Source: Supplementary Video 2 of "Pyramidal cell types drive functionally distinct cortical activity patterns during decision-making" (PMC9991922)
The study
The authors label different types of cortical pyramidal neuron in mice, image their activity across the dorsal cortex during an auditory decision task, and silence them optogenetically. In the task, head-fixed mice touch handles to start click sounds on the left and/or right, wait through a delay, then lick one of two spouts.

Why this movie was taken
It is an example session of the raw imaging for one type, pyramidal tract (PT) neurons, which project to subcortical structures. The mouse is Fezf2-CreER crossed to Ai162, so PT neurons express the calcium indicator GCaMP6s. One panel shows the dorsal cortex of both hemispheres. Colour is fluorescence change (ΔF/F, -10 to 10%): red to yellow is an increase, blue a decrease, black near zero. The signal was corrected for hemodynamics using violet-light frames, giving 15 corrected frames per second; playback speed is not stated. No clock, task-event marks or scale bar are visible in the two frames checked.

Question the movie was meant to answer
How does PT neuron activity vary over space and time across the dorsal cortex during the task?

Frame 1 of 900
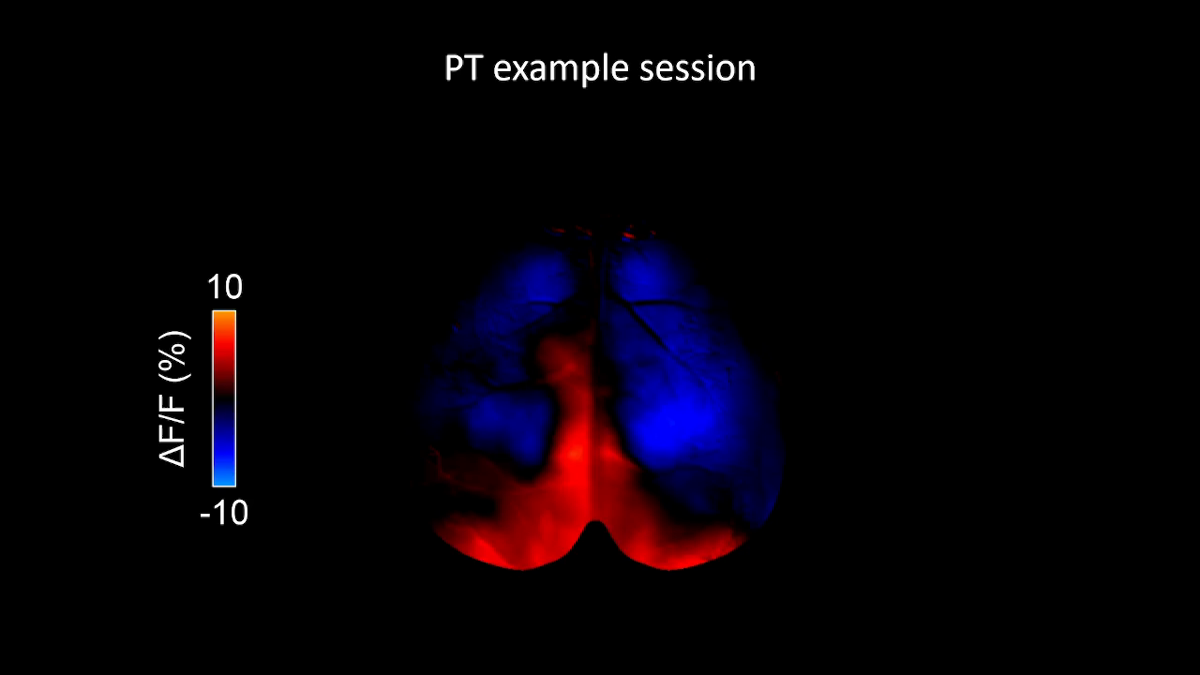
Pyramidal tract (PT) neurons are layer 5 output cells that carry cortical signals to subcortical targets such as the superior colliculus, brainstem and spinal cord. Their apical dendrites branch near the surface, so each patch here probably pools calcium from many tufts and deeper cell bodies rather than single neurons. When PT cells spike or their dendrites are strongly excited, calcium enters and GCaMP6s brightens; it decays over hundreds of milliseconds or longer, so brief bursts are smoothed. The movie asks which areas these output cells engage, and when, as the mouse senses, waits and licks.

PT activity is already split by region. Calcium is above baseline in a midline band that fits retrosplenial cortex and continues into posterior, largely visual cortex in both hemispheres. In one hemisphere the band reaches forward into medial frontal, probably secondary motor, cortex. Frontal and lateral regions are below baseline, most deeply in probable somatosensory–parietal cortex of the opposite hemisphere. So the two sides share a layout but are not equally active. A negative value means less calcium than the reference, perhaps from reduced input or fading earlier activity, and does not by itself show inhibition. Without event marks, I cannot assign this state to a task phase.

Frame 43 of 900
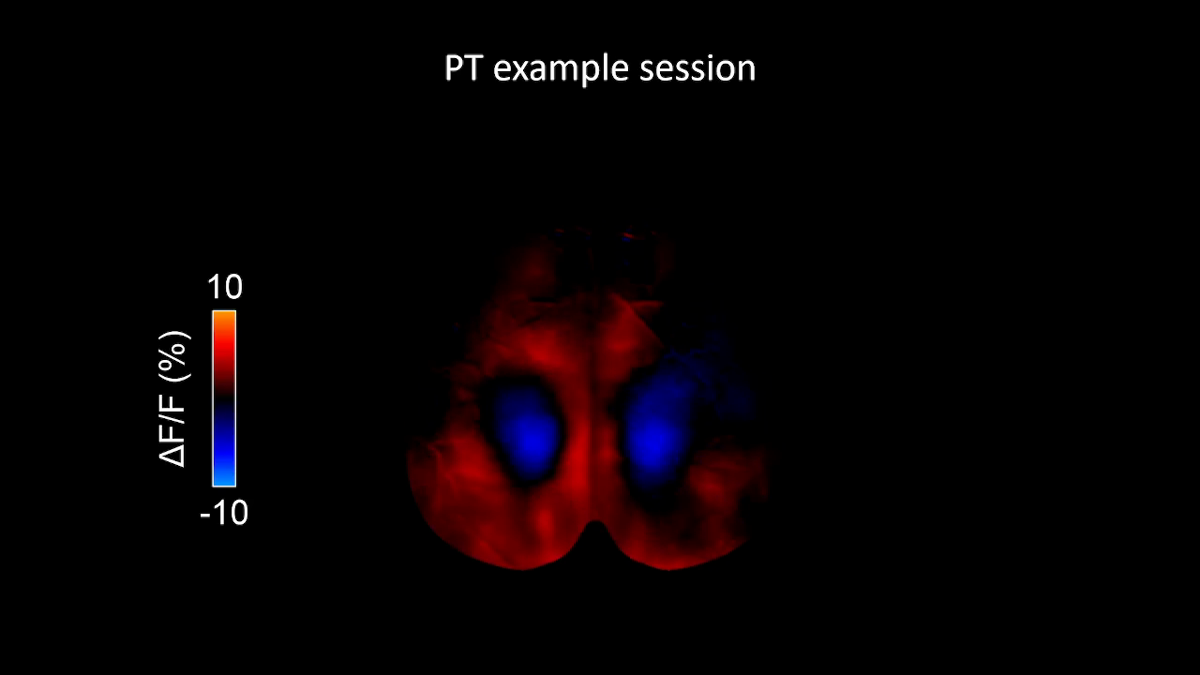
PT neurons first quieten, then much of the dorsal cortex becomes active again in both hemispheres. Over about the first 17 frames calcium fades along retrosplenial and visual cortex, while the probable somatosensory–parietal patches sink further below baseline. The gradual fall could be GCaMP6s decay after an earlier burst, reduced input, or both.

Recovery then begins together in frontal, lateral and parietal cortex of both hemispheres, while visual cortex goes on fading for about another 20 frames. Anterior frontal cells climb from 4–6% below baseline to near zero. Probable secondary motor cortex is the first to turn clearly positive in the hemisphere where it was active before, but only because it never fell below baseline; its counterpart gains more and catches up. From about frame 39 calcium rises faster and more widely: medial frontal, retrosplenial and posterior-lateral cortex are now above baseline. A shared drive from movement or arousal could recruit PT cells this broadly, and the earlier return of frontal than visual cells would also fit motor preparation; without event marks I cannot choose.

The parietal patches recover partly but stay about 5% below baseline, now nearly matched in depth across the midline. The early asymmetry was therefore largely transient, although lateral cortex on the initially more depressed side still lags. PT output is regionally selective even during this widespread rise.

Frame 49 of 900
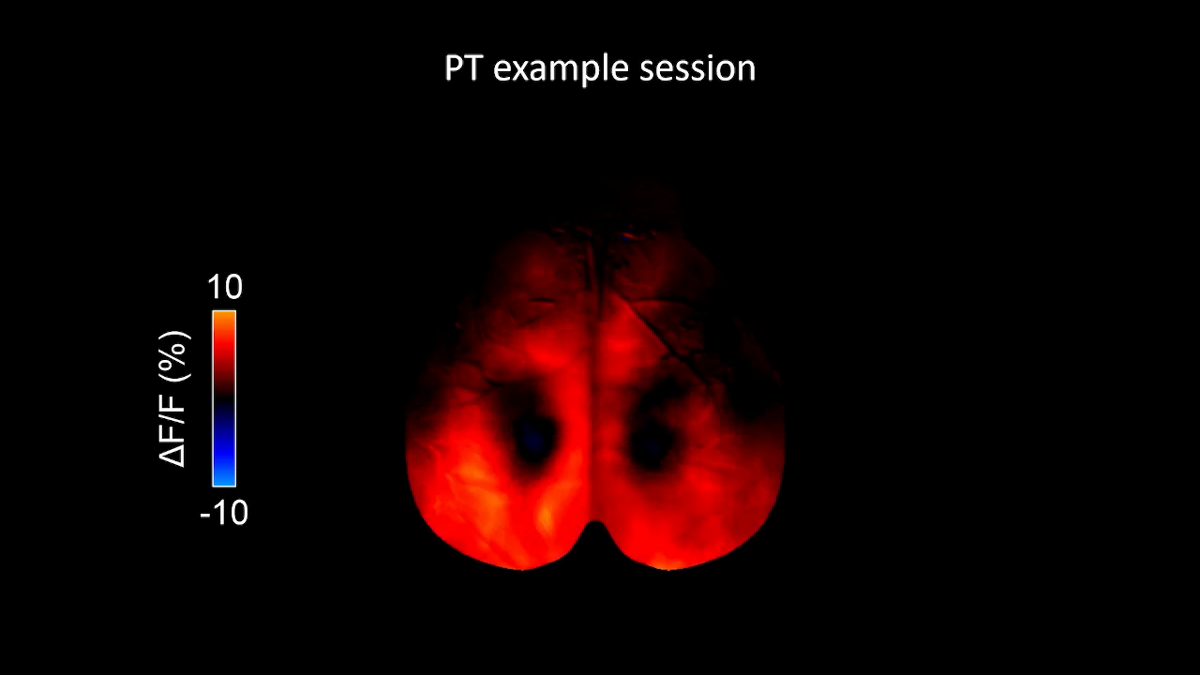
PT neurons across both hemispheres are being driven up together, so the regional pattern now rides on a shared rise. Calcium climbs in posterior-lateral, visual and retrosplenial cortex, to about 7% above baseline in the hemisphere where the midline stayed more active. The parietal patches climb by about 5%, from well below baseline to just under it in their cores. Their borders shrink as a broad rise would predict, so this need not be a wave invading them. The gain is nearly steady from frame to frame, with no clear levelling yet, so the cells are probably still being driven rather than showing the tail of a single brief burst; GCaMP6s smooths whatever the firing rate does.

Frontal cortex recovered while visual cortex was still fading, but posterior cortex has now overtaken it, and anterior-lateral regions gain least. Motor preparation alone is therefore a weaker explanation. Movement or arousal, which in other mouse recordings engages much of dorsal cortex (PMC8324299), probably contributes, perhaps with visual or other sensory input. Because the parietal cores were not held down, their low signal looks more like a lower starting level than sustained suppression.

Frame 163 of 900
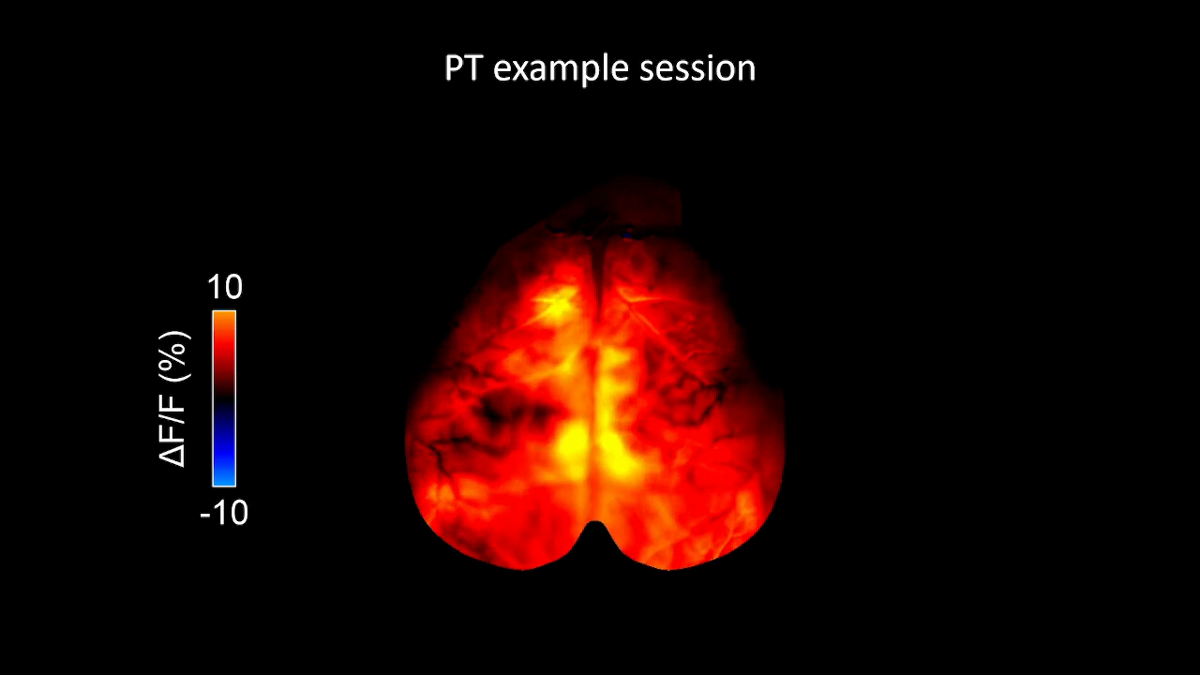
PT neurons pass from a broadly shared rise into separate regional bursts. Visual cortex brightens further on both sides, then fades. Meanwhile a probable sensorimotor patch activates and lingers in the previously lagging hemisphere, which would fit one-sided limb movement or touch.

The parietal patches then separate: one fills in while its counterpart sinks again, even though nearby cortex stays active. A fixed lower starting level, as I suggested earlier, therefore no longer suffices; their input probably changes locally. Both territories next surge beyond the displayed range, joined by posterior-lateral visual cortex mainly on the side of the late patch, so these PT cells were available but weakly driven, perhaps until somatosensory or task-related input arrived.

Medial frontal PT cells, mainly in the opposite hemisphere to the sensorimotor patch, climb while this posterior burst is still at its peak and pass the top of the range roughly 15 frames after the parietal cells do. They then hold as the burst contracts toward medial parietal and retrosplenial cortex. Posterior and frontal cells are thus active together before the balance moves forward, which could support action planning, but movement is equally possible. Residual blood-volume signal may contribute to the branching low areas in lateral cortex.

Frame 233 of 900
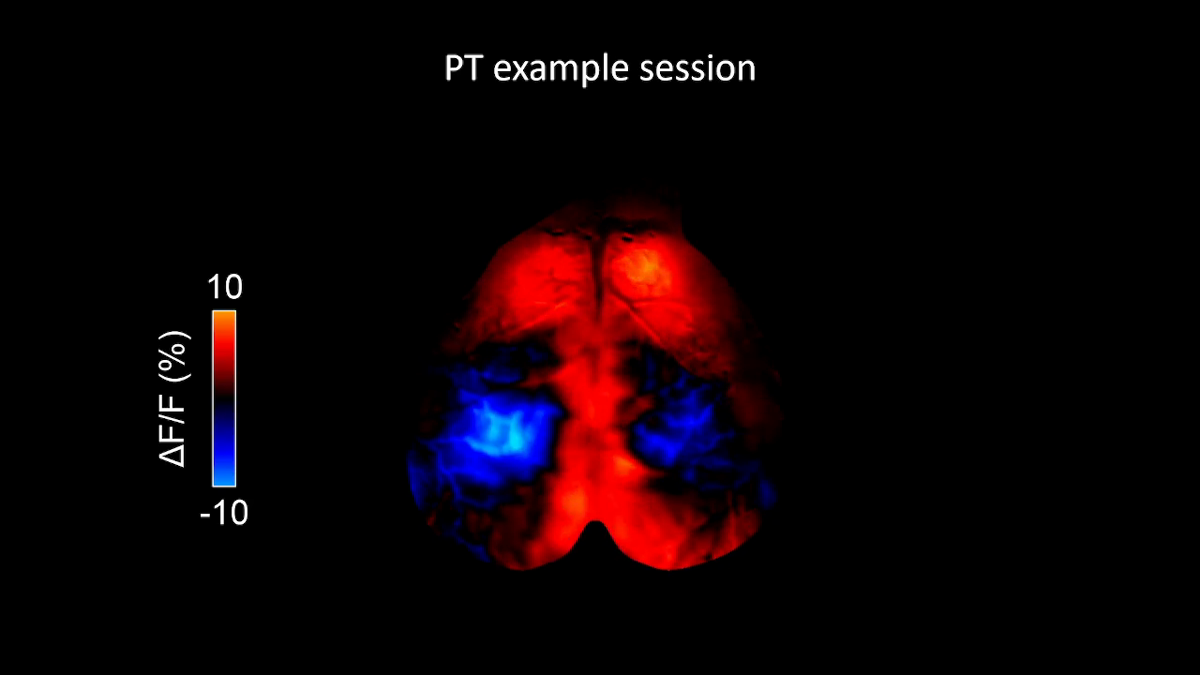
PT activity shifts from a posterior burst to a frontal–midline pattern, while the somatosensory–parietal territories fall silent relative to their average. Visual, retrosplenial and medial parietal cells first fire together, pushing calcium beyond the displayed range in both hemispheres. A brief dip then affects almost the whole dorsal cortex, anterior frontal cells included, and about a dozen frames later most areas rebound. A shared drive such as movement or arousal probably dropped and returned. Retrosplenial and medial parietal cortex dip least, re-intensify, then fade to a moderate level. This second posterior burst arrives after medial frontal cortex was already active, so the posterior-to-frontal order I proposed earlier is not a simple one-way sequence.

The parietal patches take part in the dip and the rebound, first and deepest in the hemisphere with the earlier frontal focus, and then both drop well below baseline. During this last fall frontal PT cells stay active, so a global loss of arousal is unlikely; local sensory or movement-related drive has probably fallen.

Within frontal cortex, the strongest activity moves to a more anterior site in the opposite hemisphere, plausibly anterolateral motor cortex. In other mouse studies neurons here fire during licking and forelimb movement (PMC10255067), but lick planning or execution remains a guess here.

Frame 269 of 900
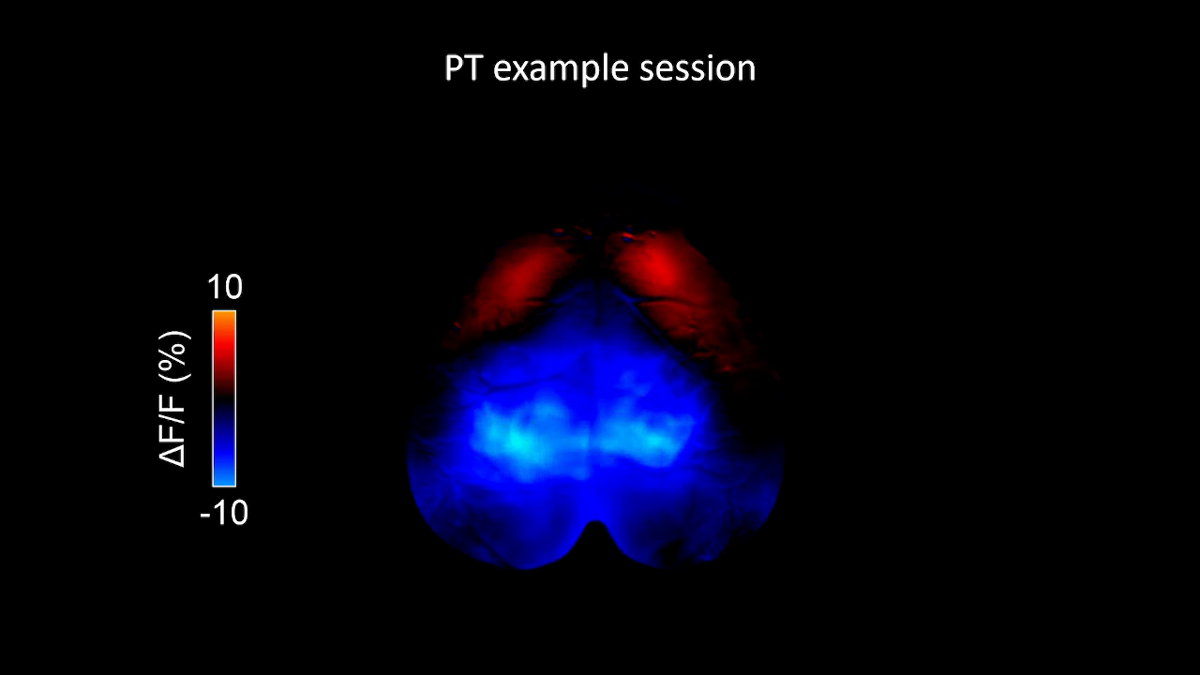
PT neurons along the midline lose their drive, leaving activity mainly in anterolateral frontal cortex of both hemispheres. Retrosplenial and medial parietal calcium fades first, with small posterior-medial visual areas holding out longer. All then drop well below baseline, joined by medial frontal cortex. GCaMP6s decay smooths this fall, but sinking below average suggests that firing itself became sparser than usual; incompletely corrected blood-volume changes could deepen the dip.

The more depressed parietal patch bottoms out and partly recovers, while its counterpart keeps sinking. They end nearly matched and linked across medial parietal cortex, so one-sided differences give way to a shared low state. My earlier emphasis on purely local loss of drive is now too narrow: reduced movement, arousal or broad input probably contributes.

Frontal PT cells weaken too, yet stay above baseline, slightly stronger in the hemisphere with the earlier anterior focus. Their slower decline suggests continuing drive, perhaps for holding or preparing a lick, though without event marks licking itself remains possible.

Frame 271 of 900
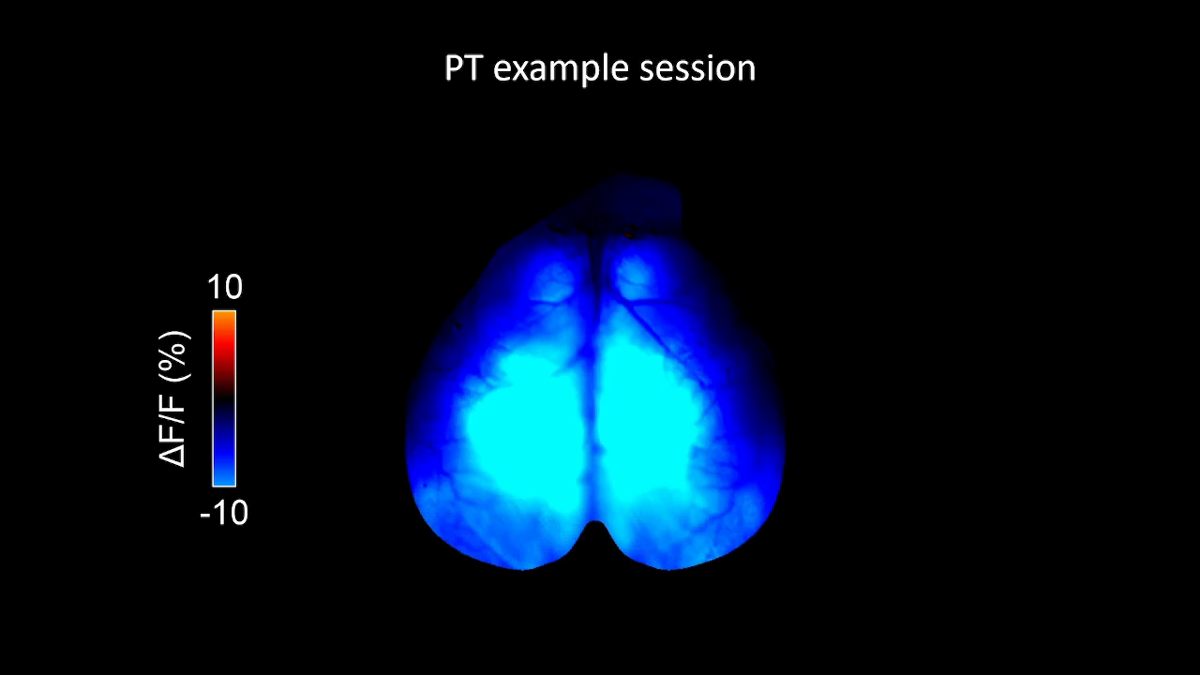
PT neurons cannot have produced this whole change physiologically in real time. In two frames the anterolateral frontal areas go from clearly above baseline to well below it, while parietal, retrosplenial and medial frontal cortex fall past the bottom of the scale in both hemispheres. GCaMP6s usually takes hundreds of milliseconds or more to release calcium and dim, so at 15 frames per second even complete silence should leave a fading frontal signal. The drop also reaches the area ahead of the cortex, where little PT signal is expected. A join between trials, or a brief illumination or correction error, is therefore more likely than sudden cortical inhibition.

If this is a new trial, PT calcium may start from a low, symmetrical state, deepest in parietal–midline cortex and shallower laterally, but its depth cannot be trusted as reduced firing. The continuing frontal drive I proposed is neither confirmed nor refuted.

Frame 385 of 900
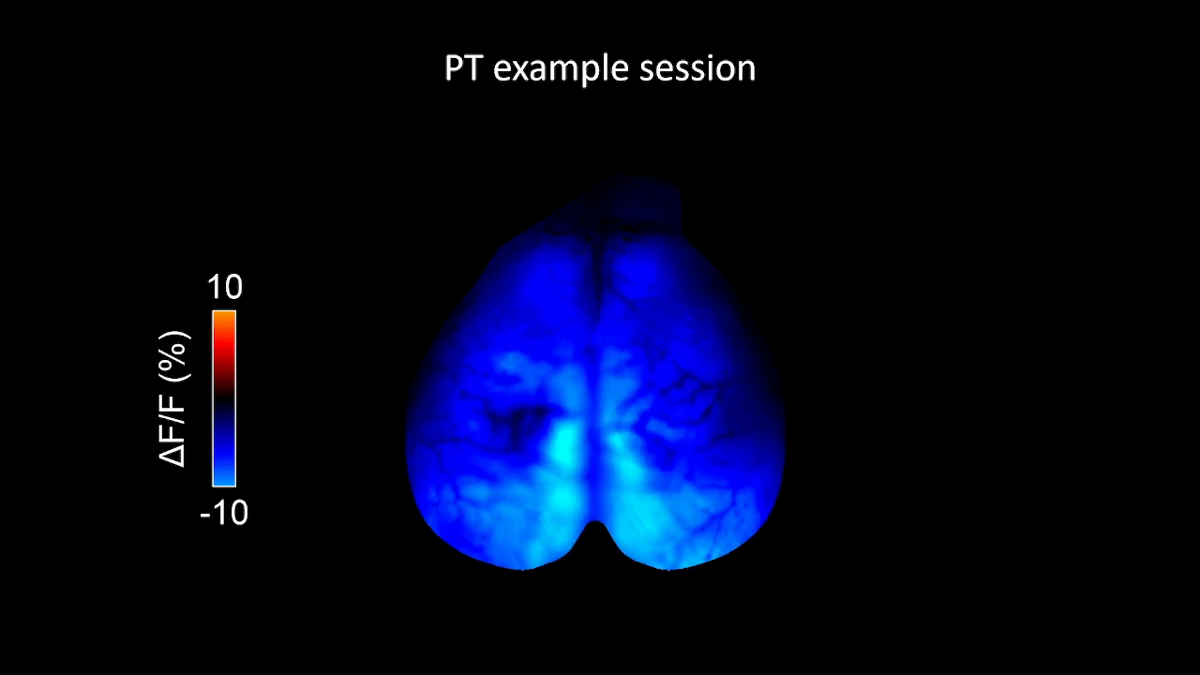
PT neurons stay in a low-calcium state for most of this interval, then recover across the dorsal cortex, most strongly in somatosensory–parietal areas. The persistence makes the brief illumination error I suggested unlikely; a join to a new trial with low starting activity fits better, though a baseline offset could exaggerate its depth.

The low state is not static. Lateral parietal and parts of visual cortex edge upward, then medial posterior cortex sinks again, while anterolateral frontal PT cells decline slowly by a similar amount, about 3%, on both sides and remain lower in one hemisphere. Such gradual, regional changes suggest sparse activity and fading calcium.

Recovery then comes within about 19 frames. Parietal cortex climbs from beyond the lower limit to about 5–6% below baseline, with one small patch nearer zero, while retrosplenial and medial visual cortex stay lowest. Since parietal cells had been among the most depressed, a uniform offset cannot explain this reversal. Limb movement or touch, perhaps handle contact, could drive it, but another trial join remains possible.

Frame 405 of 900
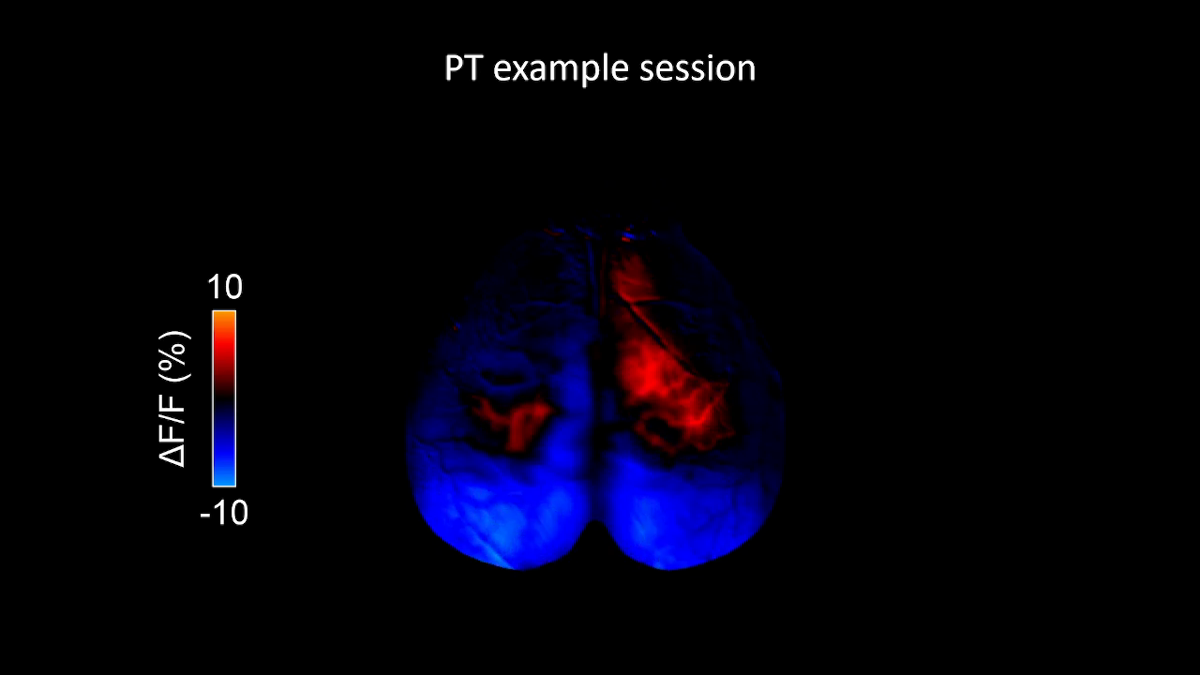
PT neurons in somatosensory–parietal and motor cortex are now being driven selectively, while visual and retrosplenial cells stay below baseline. The rise is slow at first and not shared by everyone: visual cortex, especially laterally and in one hemisphere, sinks slightly further until about eight frames before the end. Then calcium accelerates upward everywhere. The parietal patch that had already recovered most goes positive, keeping its shape. In the opposite hemisphere a larger sensorimotor territory overtakes it, along with a strip of medial frontal, probably secondary motor, cortex. Frontal and sensorimotor sites rise too closely together to say which leads.

Limb movement or touch, perhaps reaching for or gripping the handles, fits best: limb areas would receive input from touch and posture while PT cells send motor commands down to brainstem and spinal cord. The stronger response on one side suggests unequal use of the limbs. Paired bright and dark edges along vessels and the frontal margin suggest slight brain motion, which supports movement but makes thin edge signals unreliable.

The continuous, accelerating rise makes the second trial join I considered unnecessary for this recovery.

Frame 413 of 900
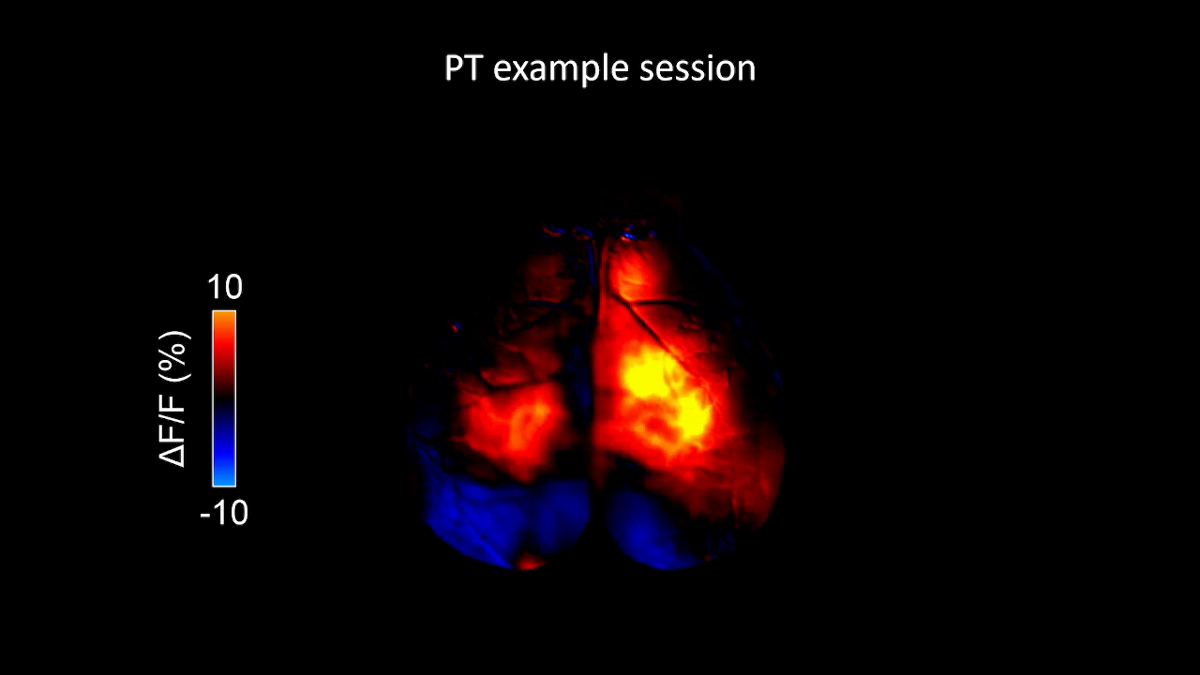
PT neurons in the sensorimotor cortex of the leading hemisphere now fire in a strong burst. Two separate foci exceed the displayed range, growing in place from sites that were already the most active rather than spreading across the cortex. They may be neighbouring limb maps, driven by touch and posture while their PT cells send commands toward the spinal cord. The region between and behind them also brightens but keeps a weaker core, so the drive is patchy within this territory.

The opposite parietal patch fills in more weakly, and medial frontal cortex strengthens on both sides, still unequally. This fits a movement using both sides of the body with one limb dominating.

Visual cortex also climbs, though it stays below baseline, and posterior-lateral cortex turns positive only in the leading hemisphere. My earlier "selective" drive was therefore too narrow: a broad rise, perhaps arousal or movement, now accompanies the local burst. Click-evoked auditory input could contribute laterally, but without event marks that is a guess.

